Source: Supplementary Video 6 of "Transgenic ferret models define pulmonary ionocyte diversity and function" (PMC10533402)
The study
The authors build transgenic ferrets to label pulmonary ionocytes, a rare airway epithelial cell type rich in the chloride channel CFTR, to remove them, or to delete CFTR in them, and study what these cells do.

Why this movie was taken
It is live time-lapse imaging of lineage-traced ionocytes in an airway epithelium grown from ferret tracheal basal cells at an air-liquid interface (ALI). In the study's tracing cultures, FOXI1-CreERT2 is activated by hydroxytamoxifen and switches a ROSA-TG reporter from Tomato to EGFP in FOXI1-lineage cells. The movie is a single greyscale panel; bright objects are presumably the traced, fluorescent cells, and unlabelled neighbours are not distinguishable. The caption does not state the exact reporter, tamoxifen schedule, culture age, microscope or frame interval, and no clock is printed. The scale bar reads 100 pixels, which the caption converts to 291.66 µm. The dark patch at lower right is not explained.

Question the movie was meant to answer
How do traced cells look and behave over time in a living culture, in shape, position and brightness?

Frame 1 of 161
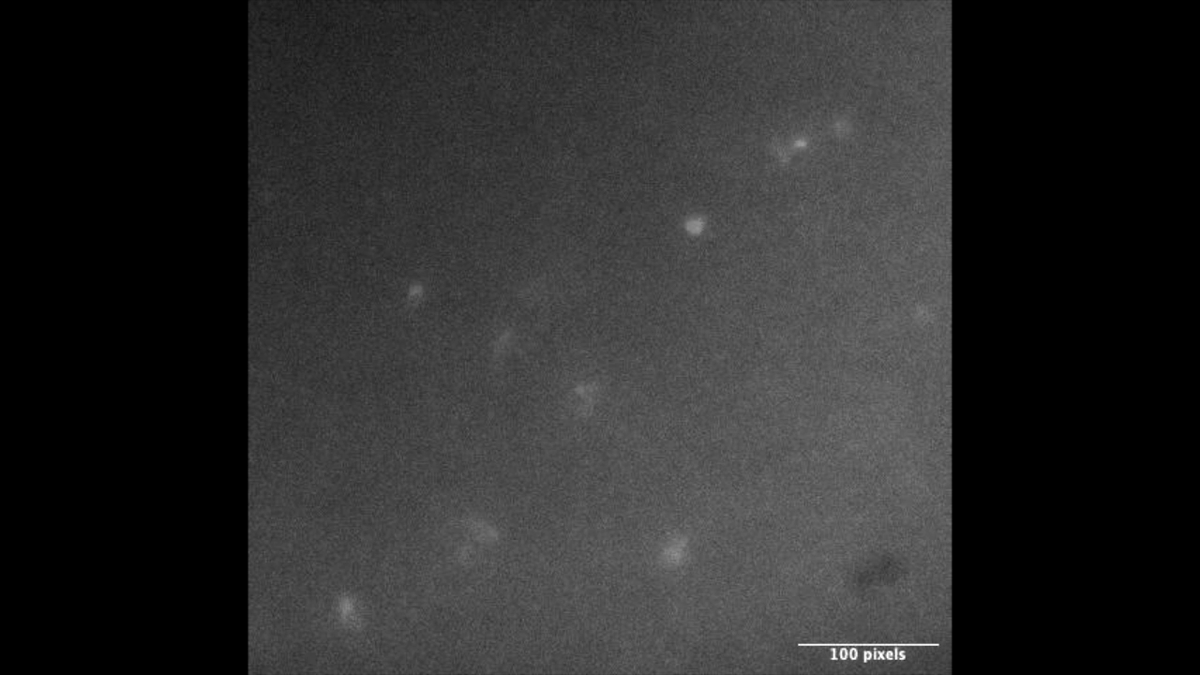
This culture is a ferret airway epithelium regrown from tracheal basal cells, with its apical surface facing air. Basal cells renew the sheet and give rise to secretory, ciliated and rare cell types. Among the rare cells, ionocytes depend on the transcription factor FOXI1 and are rich in CFTR, the apical channel that conducts chloride and bicarbonate and so helps set the volume and pH of airway surface liquid. Hydroxytamoxifen lets FOXI1-CreERT2 recombine the reporter, a permanent, heritable mark, so a cell stays labelled even if FOXI1 later falls. The movie asks whether these cells hold their place and shape or move and remodel; it does not measure ion transport.

At the start, the traced cells are sparse: about ten signals are scattered over roughly 1.4 mm, separated by epithelium that is presumably continuous but unlabelled. That fits a rare lineage, although incomplete recombination would also thin the label. One cell is compact and bright, while others are dim, diffuse or paired, as near the upper right. The pairs could be neighbouring cells or parts of one cell. Reporter level and depth in the sheet could both explain the brightness differences, and blur makes the signals too broad to give true cell size. A single frame cannot show motility.

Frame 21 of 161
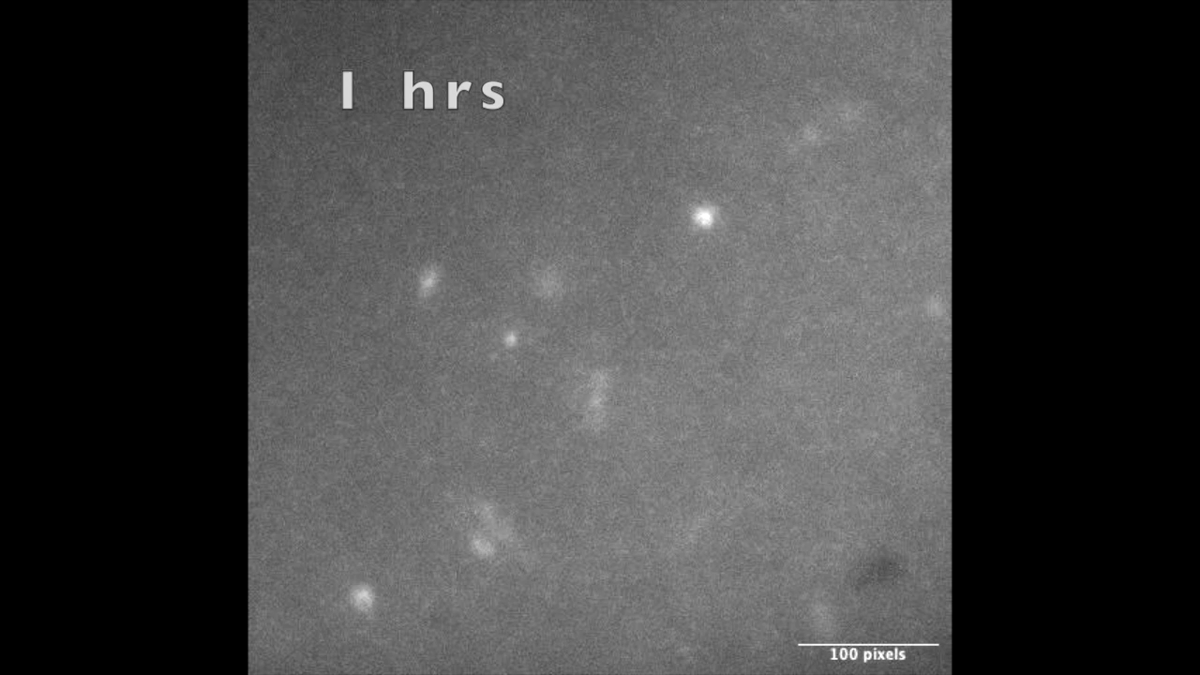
Over roughly the first hour and a half the traced cells largely keep their spacing, so this interval gives no clear sign of ionocytes crawling independently through the sheet. Most shift the same way by roughly 30 µm while the dark patch stays put, which points to the culture or stage drifting, though a collective slide of the epithelium would look similar. The fixed patch is therefore probably in the optics rather than the tissue.

Against that shared shift, individual signals change differently. The cell near the lower right fades to a faint smear, the upper-right group dims, a diffuse cell near the centre tightens into a small bright spot, and its neighbour becomes elongated. Another faint signal comes into view at the lower edge, about 300 µm from the fading one, so it is a separate cell and not the same one displaced. These cells may be changing shape or depth, but uneven focus drift could do the same, and one elongated signal could be two overlapping cells. The general brightening includes the background and arrives abruptly, so it is not evidence of rising reporter expression.

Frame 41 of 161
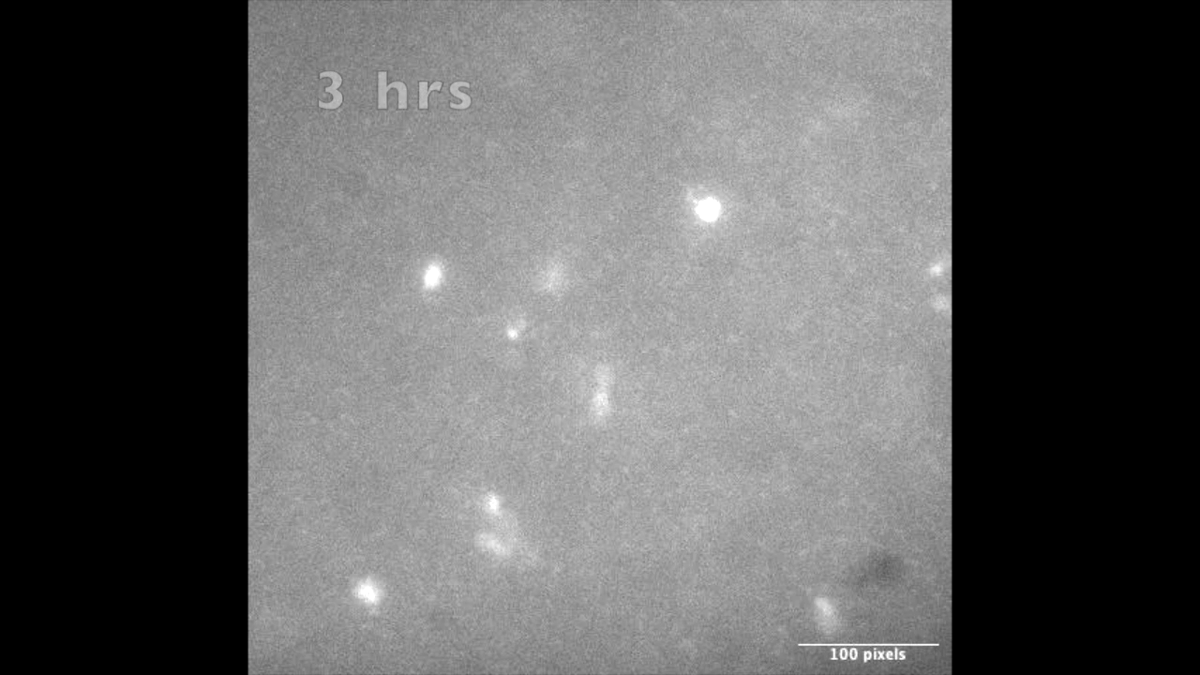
The traced cells are changing individually while staying in place. They share a drift of about 15–20 µm over roughly an hour and a half, and no cell clearly leaves its neighbours.

The brightest cell shows a short extension on one side by about 2 h, less distinct by 3 h. Ionocytes in other work have cellular extensions (PMC11045446), so this may be one extending or coming into focus, although a dim adjacent cell could look the same. The small central cell gains a faint second lobe, and the lower-left pair resolves into a compact cell and an elongated one.

The cell at the lower edge becomes distinct, while the lower-right cell that faded earlier stays close to background at its own site; whether that cell sank out of focus, was shed or died is not shown. At the right edge, a second signal brightens about 70 µm from its neighbour without any visible splitting, which argues against a division there. Since the upper-right group tightens and then fades, changing depth or focus probably contributes. Background also rises, so brightness still cannot report expression.

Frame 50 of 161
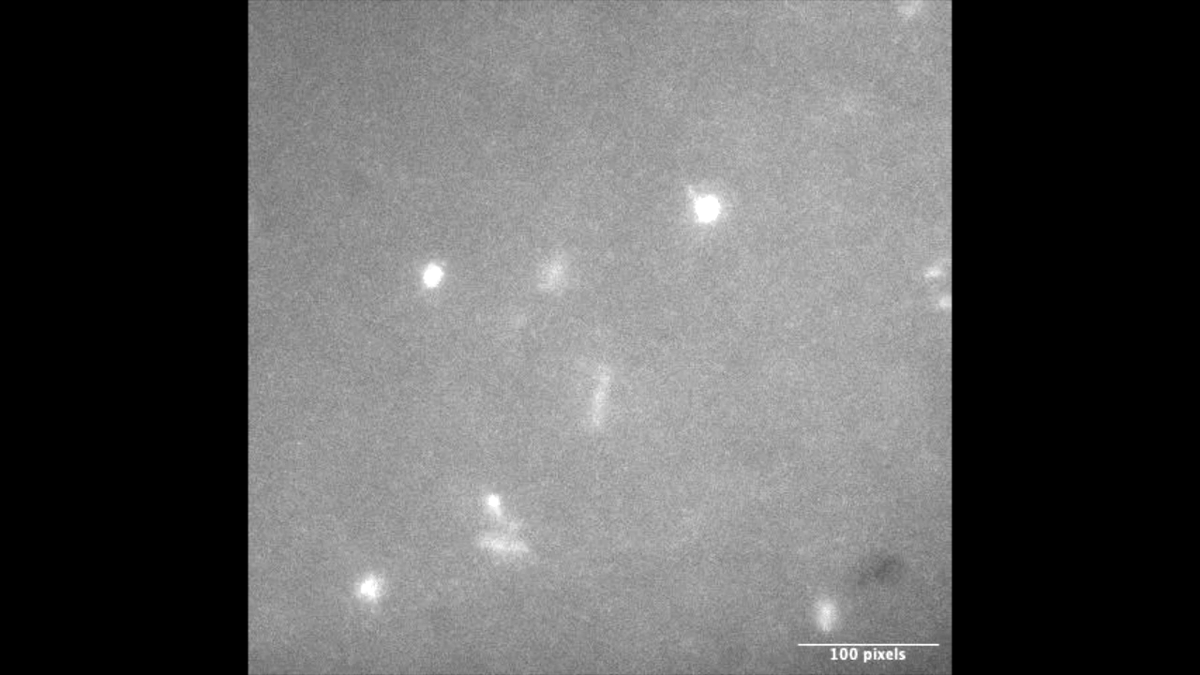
The small central cell loses its signal within a few frames late in this interval, first becoming diffuse and then leaving a barely visible haze. Nearby traced cells stay bright, so field-wide bleaching or defocus is unlikely, and normal reporter turnover would be slower. The cell may have moved out of the focal plane, been shed, or leaked its fluorescent protein on dying; only its return would single out a focus change.

The brightest cell keeps its one-sided extension through most of the interval, which strengthens the case for a real process. The lower-left cell's signal draws out into a bar, and the central elongated signal loses its bright lower end and becomes more even. By the caption's scale, both span over 100 µm, much longer than a typical airway cell body is wide, so they are probably long processes or several overlapping cells. Positions otherwise barely change, so remodelling in place still dominates over migration.

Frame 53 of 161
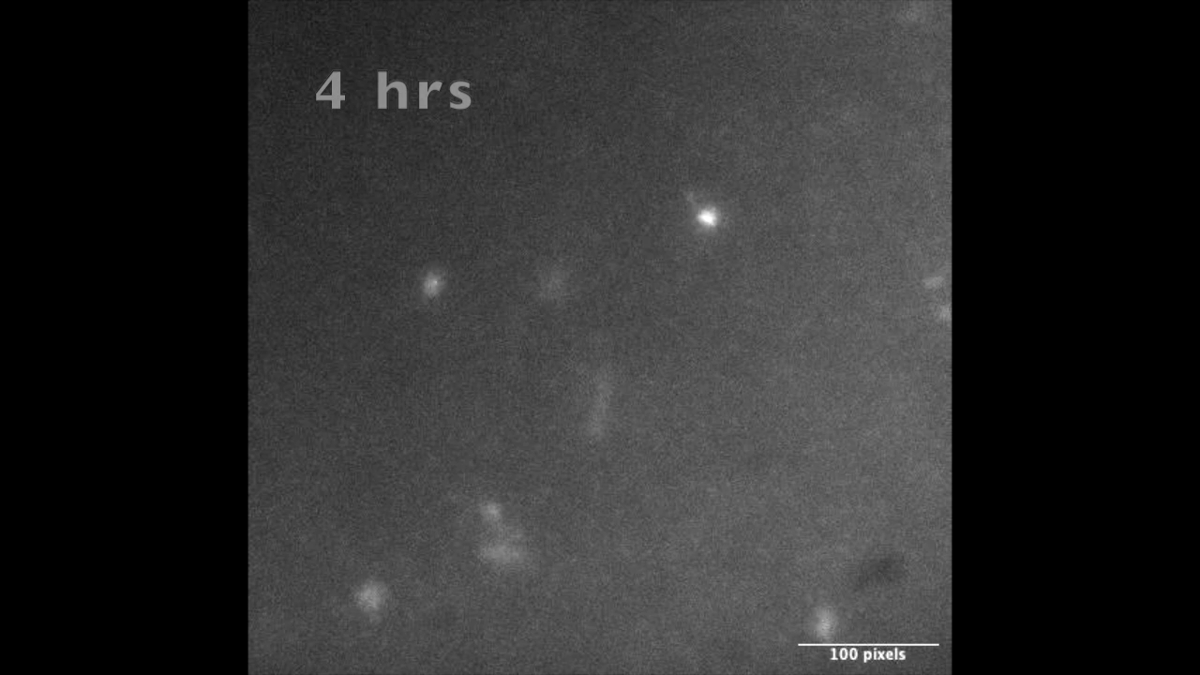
The traced cells hold their arrangement as the culture reaches 4 h, with no clear migration or division over this interval of roughly a quarter of an hour. They all shift together by about 20 µm while the dark patch stays fixed, again favouring drift of the culture or stage over cells crawling independently.

All the cells dim along with the background, so a change in illumination, exposure or display scaling is more likely than every cell losing reporter at once. The brightest cell's apparent shrinkage is therefore probably reduced saturation, not contraction. Its one-sided extension persists and travels with it, which supports an attached process, though a dim neighbour carried in the same sheet would do the same.

The compact cell of the lower-left pair becomes more diffuse, with a faint sideways projection; a process or slight defocus could explain this. The last haze of the small central cell sinks to background. The diffuse cell beside it, until recently the fainter of the two, is still visible, so the overall dimming alone does not hide the missing cell. Being shed, dying or moving out of the focal plane all remain possible.

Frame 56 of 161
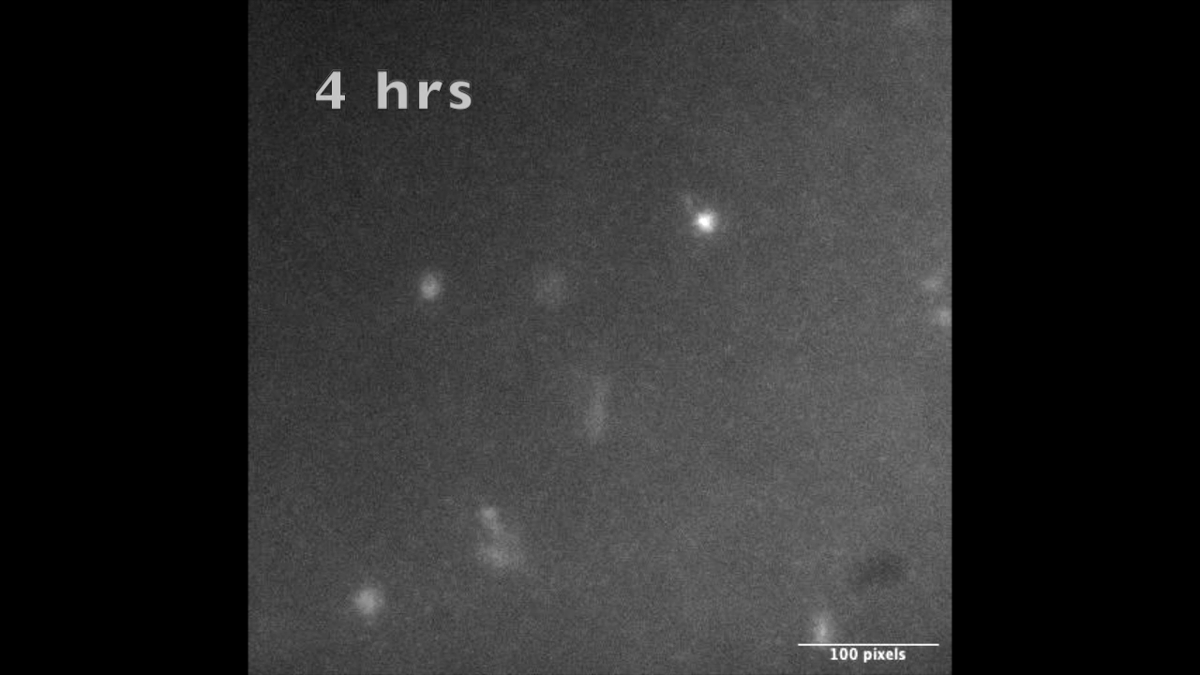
The traced cells remain in place through this short interval near 4 h, with no convincing crawling or division. They share another shift of roughly 10 µm while the dark patch stays fixed, again consistent with culture or stage drift.

The lower-left pair changes most: its bar-like member becomes shorter and rounder, and faint signal now seems to bridge it to the compact cell above. The bar may have retracted a process or tilted within the sheet. The bridge could be a process between the cells, but their blurred outlines could also simply overlap, and a small focus change could produce both effects.

The brightest cell's extension persists through another shared shift, so a process remains plausible. The small central cell's site stays at background level. The faint haze still visible nearby is the diffuse neighbour that has lain between the upper-left and brightest cells from the start, so it says nothing about the lost cell's fate.

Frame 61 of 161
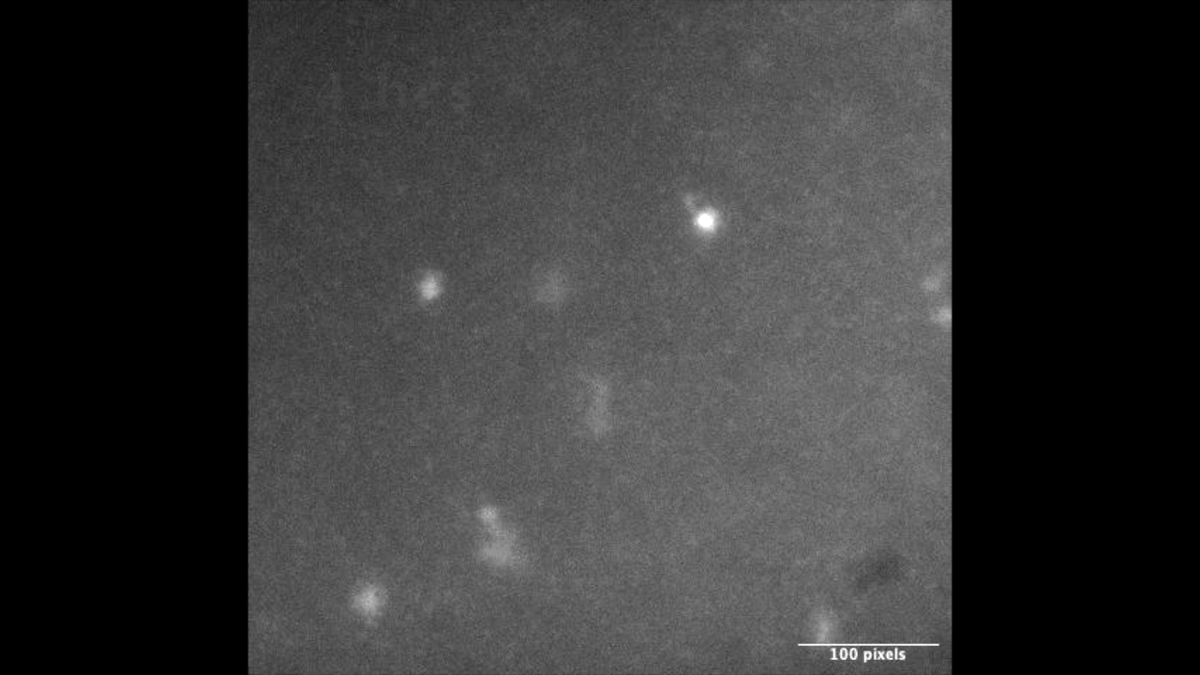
The traced cells hold their places for roughly another 20 minutes, with no resolvable migration, division or loss. Such stability fits cells anchored by junctions in a settled epithelium, although the junctions and unlabelled neighbours cannot be seen here.

The faint bridge between the lower-left pair persists, so it is not a momentary flicker. A cell process remains possible, but two stationary, overlapping cells would look the same. The brightest cell's extension now ends in a dim, rounded lobe about 60 µm from the cell's centre by the caption's scale. That makes a dim neighbour at least as plausible as a process, so the earlier notes leaned too far toward a process.

The small central cell leaves no signal above background at its site, while the diffuse cell beside it stays visible and in place. Cells and background dim and then brighten together as the printed clock comes and goes, so display scaling, not reporter expression, probably explains it.

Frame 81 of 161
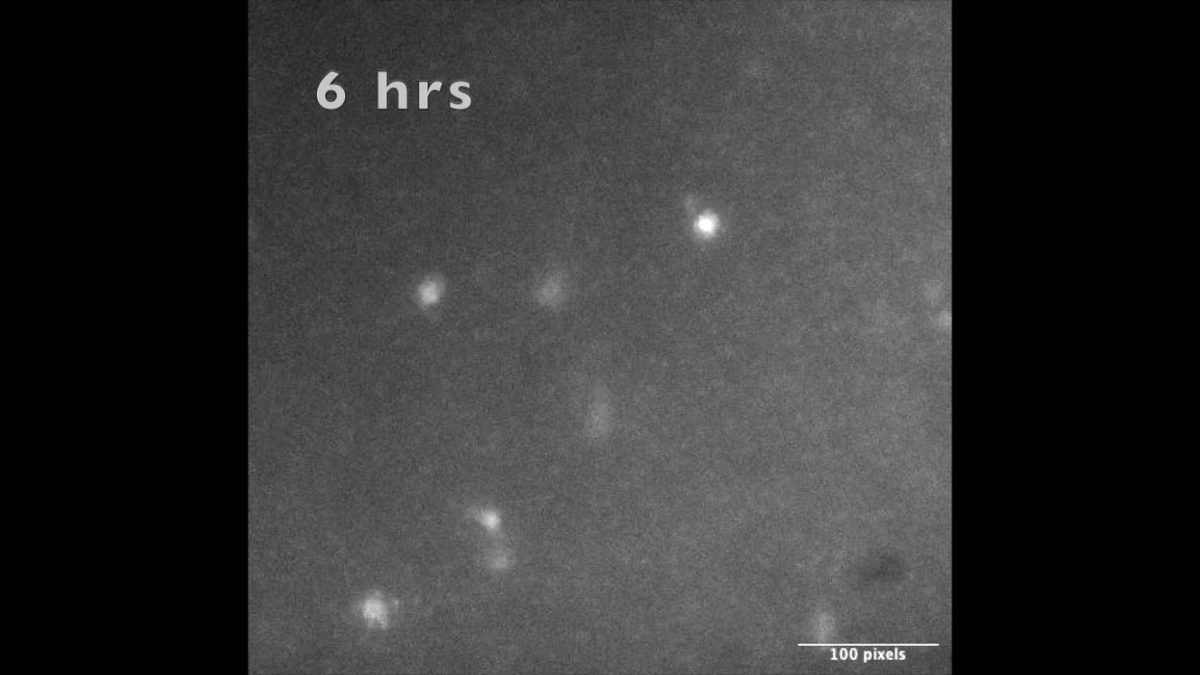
Between the 4 h mark and about 6 h, the traced cells remodel locally more than they travel. In the lower-left pair, the lower member contracts to a compact body by about 5 h, then dims, while the upper cell brightens and gains a faint sideways projection that lasts to 6 h. Their bridge thins, so a stable connection looks less likely than overlapping or changing outlines. Because one member brightens as the other fades, defocus of the whole pair cannot explain it; each cell may be changing shape or depth, with actin-based protrusion a plausible but untested driver.

The diffuse cell between the upper-left and brightest cells becomes more distinct, perhaps by moving toward the focal plane. The small central cell's nearby site stays empty for the whole interval, which makes shedding, death or a lasting move out of the plane more likely than a brief loss of focus. The lower-left corner cell becomes more irregular and shifts about 20 µm, against under 10 µm for the brightest cell. Slight rotation or stretching of the sheet could explain that without crawling. No division is apparent.

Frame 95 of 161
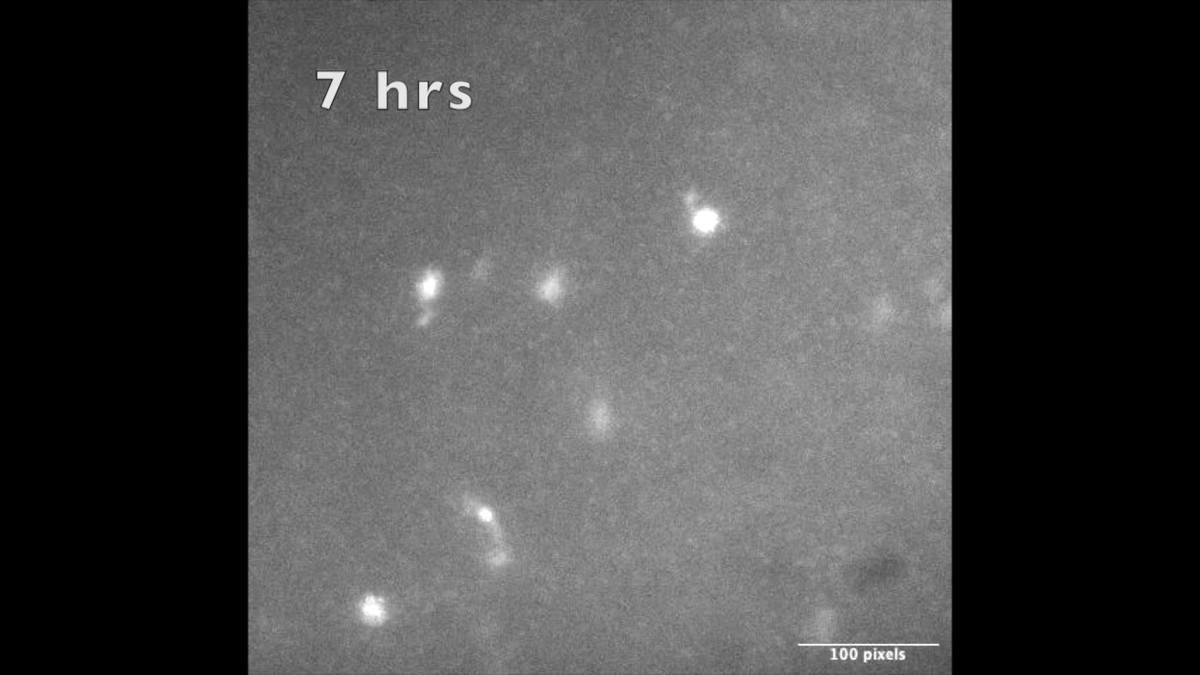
One traced cell, in the upper left of the field, probably extends a process over the last third or so of this hour. It starts as a bulge on its lower side, becomes a short stalk, and ends as a spot about 70 µm from the cell's centre by the caption's scale. The bulge precedes the general display brightening and its end moves steadily outward, so brightening alone cannot explain it. In other work ionocytes bear cytoplasmic processes; cytoskeleton-driven extension would suit this pace of a few micrometres per minute at most. A shed fragment or a hidden neighbour coming into focus remains possible.

In the lower-left pair, the upper cell's sideways projection persists and a curved bridge to the lower member strengthens again, so my earlier doubt about a lasting connection was too strong, though contact is unproven. The corner cell regains a compact outline. Cell spacing barely changes, so remodelling in place still dominates, with no clear migration or division.

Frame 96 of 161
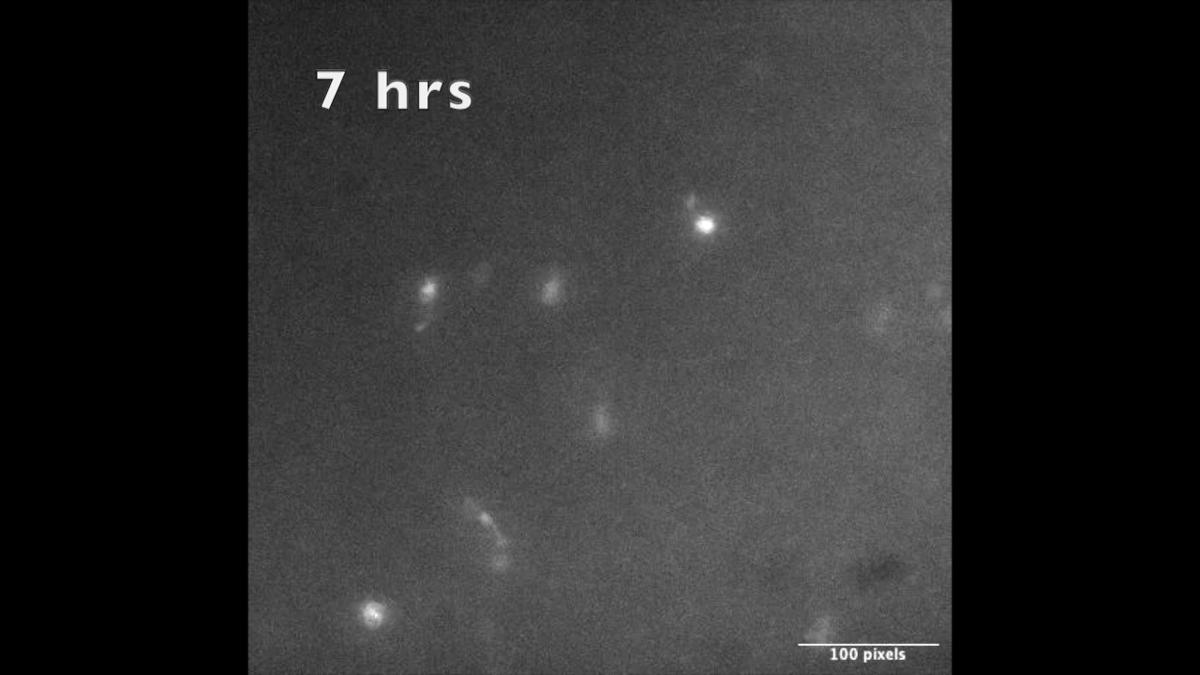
The upper-left traced cell probably keeps lengthening its process. Its tip now lies about 80 µm from the cell's centre by the caption's scale, against about 75 µm one image (roughly 8 min by the clock) earlier. The other traced cells share a shift of only about 8 µm while the dark patch stays put; the process length is measured against its own cell, so drift does not explain the extra outward movement. About 1 µm/min suits cytoskeleton-driven extension, though one image step is weak evidence. The stalk is now faint, with a small elongated tip beyond it, so the process may be thinning as it stretches, or a fragment may be separating.

In the lower-left pair, a distinct spot now sits along the bridge, giving a beaded, thin link. Local swellings along a process could look like this, as could a small overlapping fragment.

All cells dim with the background, so illumination or display scaling, not reporter loss, explains the fading and apparent shrinkage.

